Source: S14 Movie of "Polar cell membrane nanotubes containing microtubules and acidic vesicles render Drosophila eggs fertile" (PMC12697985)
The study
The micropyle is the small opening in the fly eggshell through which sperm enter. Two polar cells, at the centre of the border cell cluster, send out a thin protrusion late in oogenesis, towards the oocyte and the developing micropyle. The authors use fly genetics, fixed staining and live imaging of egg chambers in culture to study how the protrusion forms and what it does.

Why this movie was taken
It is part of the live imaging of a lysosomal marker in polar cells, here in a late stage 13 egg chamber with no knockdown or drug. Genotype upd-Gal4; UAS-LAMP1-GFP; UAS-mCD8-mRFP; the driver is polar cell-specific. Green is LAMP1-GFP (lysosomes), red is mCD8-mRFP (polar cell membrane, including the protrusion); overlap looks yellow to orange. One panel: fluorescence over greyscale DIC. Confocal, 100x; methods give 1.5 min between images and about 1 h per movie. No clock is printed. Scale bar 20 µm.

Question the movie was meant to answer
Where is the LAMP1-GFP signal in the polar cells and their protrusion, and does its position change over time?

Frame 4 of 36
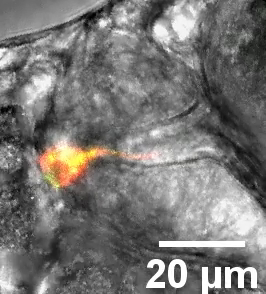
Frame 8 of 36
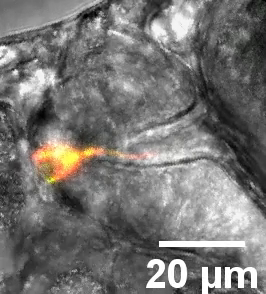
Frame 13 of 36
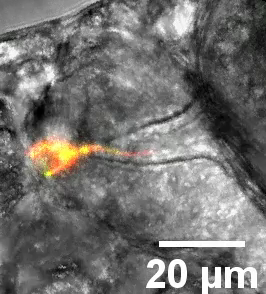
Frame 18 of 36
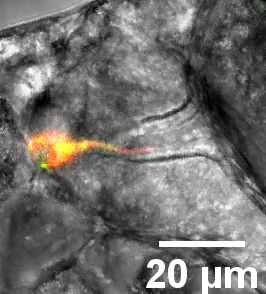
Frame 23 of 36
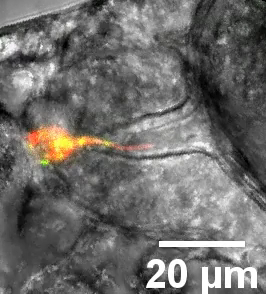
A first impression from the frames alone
LAMP1-GFP leaves the distal protrusion while the membrane process stays in place. Seen: the outer limit of LAMP1-GFP retreats from about 4 µm to about 8-9 µm short of the tip. The weak outer concentration also comes closer to the neck bead, an internal landmark, so whole-cell drift does not explain it. The mCD8-mRFP process stays continuous and does not shorten. Inference: the protrusion loses its lysosomal contents before its membrane is dismantled, so organelle clearance and membrane removal look like separate steps. Slow retrograde movement (about 0.3 µm per minute at most) is well below typical motor-driven runs. That suggests biased shuttling, cytoplasmic flow or local loss rather than one directed run. It is a single chamber.

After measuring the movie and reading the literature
Lysosome marker withdraws from a fly cell's outer protrusion
In one of three fly egg chambers examined, a lysosome marker fades from the outer part of the thin cell process that helps make the sperm entry hole and builds up nearer the cell, while the process membrane stays in place.

What could not be tested comes first. There is no z-stack, no photoconversion and only one image per 1.5 min, so transport cannot be separated from local loss. The one test of generality went against the finding: it appears in 1 of 3 chambers.

In this late stage 13 chamber the polar cell process keeps its membrane while the lysosomal marker fades from its outer part. Measured in the GFP-only version of the recording (S15), the outer limit of GFP moves from 4 µm to about 9 µm short of the membrane tip, mostly over frames 6-20. GFP 4-8 µm from the tip falls about five-fold; membrane signal there is flat. A faint residue remains near the tip, so this is depletion and not complete loss. In the micropyle frame the tip shifts only 0.5 µm. The first reader's observation stands.

Its meaning narrows. About half of the retreat is the neck bead and cell side receding from a fixed tip; the other 2.5 µm is movement relative to the bead. During frames 1-18 the summed GFP 3-13 µm from the tip is near constant, as inward redistribution predicts. Later it rises, and a mid-shaft punctum brightens nearly three-fold. So the protrusion as a whole is not emptied. No membrane removal occurs, so an order of organelle clearance before membrane dismantling is not shown.

Some measurements count against redistribution alone. The first distal punctum vanishes without a track. Membrane signal rises 29% under the growing punctum, and the distal membrane line narrows, so focus or display did change. As distal membrane signal sharpened and did not fade, defocus is an unlikely cause of the GFP loss. Local loss with later delivery from the cell body remains a serious rival.

In the early stage 13 chamber GFP reaches the membrane tip in all 29 frames. In the other late control GFP extends outward, with no membrane marker for reference. Stage or individual variation could explain the difference.

The paper describes this recording as puncta extruding from the tip towards the oocyte, and its model draws outward movement only. Yet its own Fig 8G-J shows green ending short of red, and its Discussion mentions back-and-forth vesicles and possible recycling. Inward lysosome clearance from a lasting process is known in axons (PMC3585007). What remains new is small: a measured distal depletion in one chamber, in a movie cited for the opposite direction. Z-stacks, faster sampling and more late chambers would decide whether it is a return phase.

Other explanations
Local loss of distal LAMP1 (degradation, quenching, release) with separate delivery from the cell body building the mid-shaft punctum: 28%. FOR: distal punctum disappears between frames 5 and 7 without a clean track; final gain exceeds loss. AGAINST: the limit moves gradually; sum near constant over frames 1-18; weak peaks drift from 4.75 to 6.0 µm over frames 13-19.

Focus, tilt or rotation change: 12%. FOR: DIC sharpness rises over frames 1-17, red width narrows and red peak rises, mRFP rises 29% under the punctum. AGAINST: distal mRFP is not lost, its focus seems to improve, yet GFP there falls; red and green in a process this thin (325-545 nm in the paper's Fig 3N) should leave focus together with a 2.5 Airy unit pinhole.

Stretch only: 4%. FOR: bead and punctum recede 2.4-2.7 µm together. AGAINST: limit-to-bead gap shrinks 2.5 µm.

Bleaching, display scaling or bleed-through: about 1%; GFP falls and rises in adjacent segments of the same image.

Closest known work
PMC12697985 (source, opened): same recording. Same: back-and-forth vesicles and possible recycling are mentioned. Differs: claims net movement to the tip.

PMC3585007 (opened, passages; nearest known mechanism): Jip3-dependent retrograde lysosome transport needed to clear LAMP1 vesicles from zebrafish axon terminals. Same: inward lysosome movement in a persisting process. Differs: neuron, kymographs at 2-3 frames/s, many embryos, mechanism tested.

PMC11455771 (opened, passages): retrograde autophagosome transport to the soma; different organelle and cell.

PMC10897427 (opened, passages): disassembly of microtubule protrusions in the fly wing; the passages read contain nothing on lysosomes.

PMC7769618 (search opening only): receptor degradation on testis nanotubes; not a test of this.

Left as new: a measured distal depletion of LAMP1-GFP in the polar cell process with the membrane kept, in one chamber, in a movie the paper cites for the opposite direction.

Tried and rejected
Uniform bleaching (rejected). Drift (rejected). Shaft leaving focus (made unlikely: distal mRFP kept and narrower; not excluded). DIC additive brightness (avoided with S15). Repeated frames (none). First tip detection in S12 jumped at frame 14; replaced by continuous tracking. S12 late frames: GFP and mRFP near the tip both fall, but GFP stays at the tip. My first submission said the shaft gains signal 'at the same time' as distal loss; the block sums show the gain comes mainly after frame 18, and it left out the mRFP rise under the punctum. Six literature searches. Paper text and Figs 8-9 were opened in the same batch as the first pixel look, so the reading was not blind.

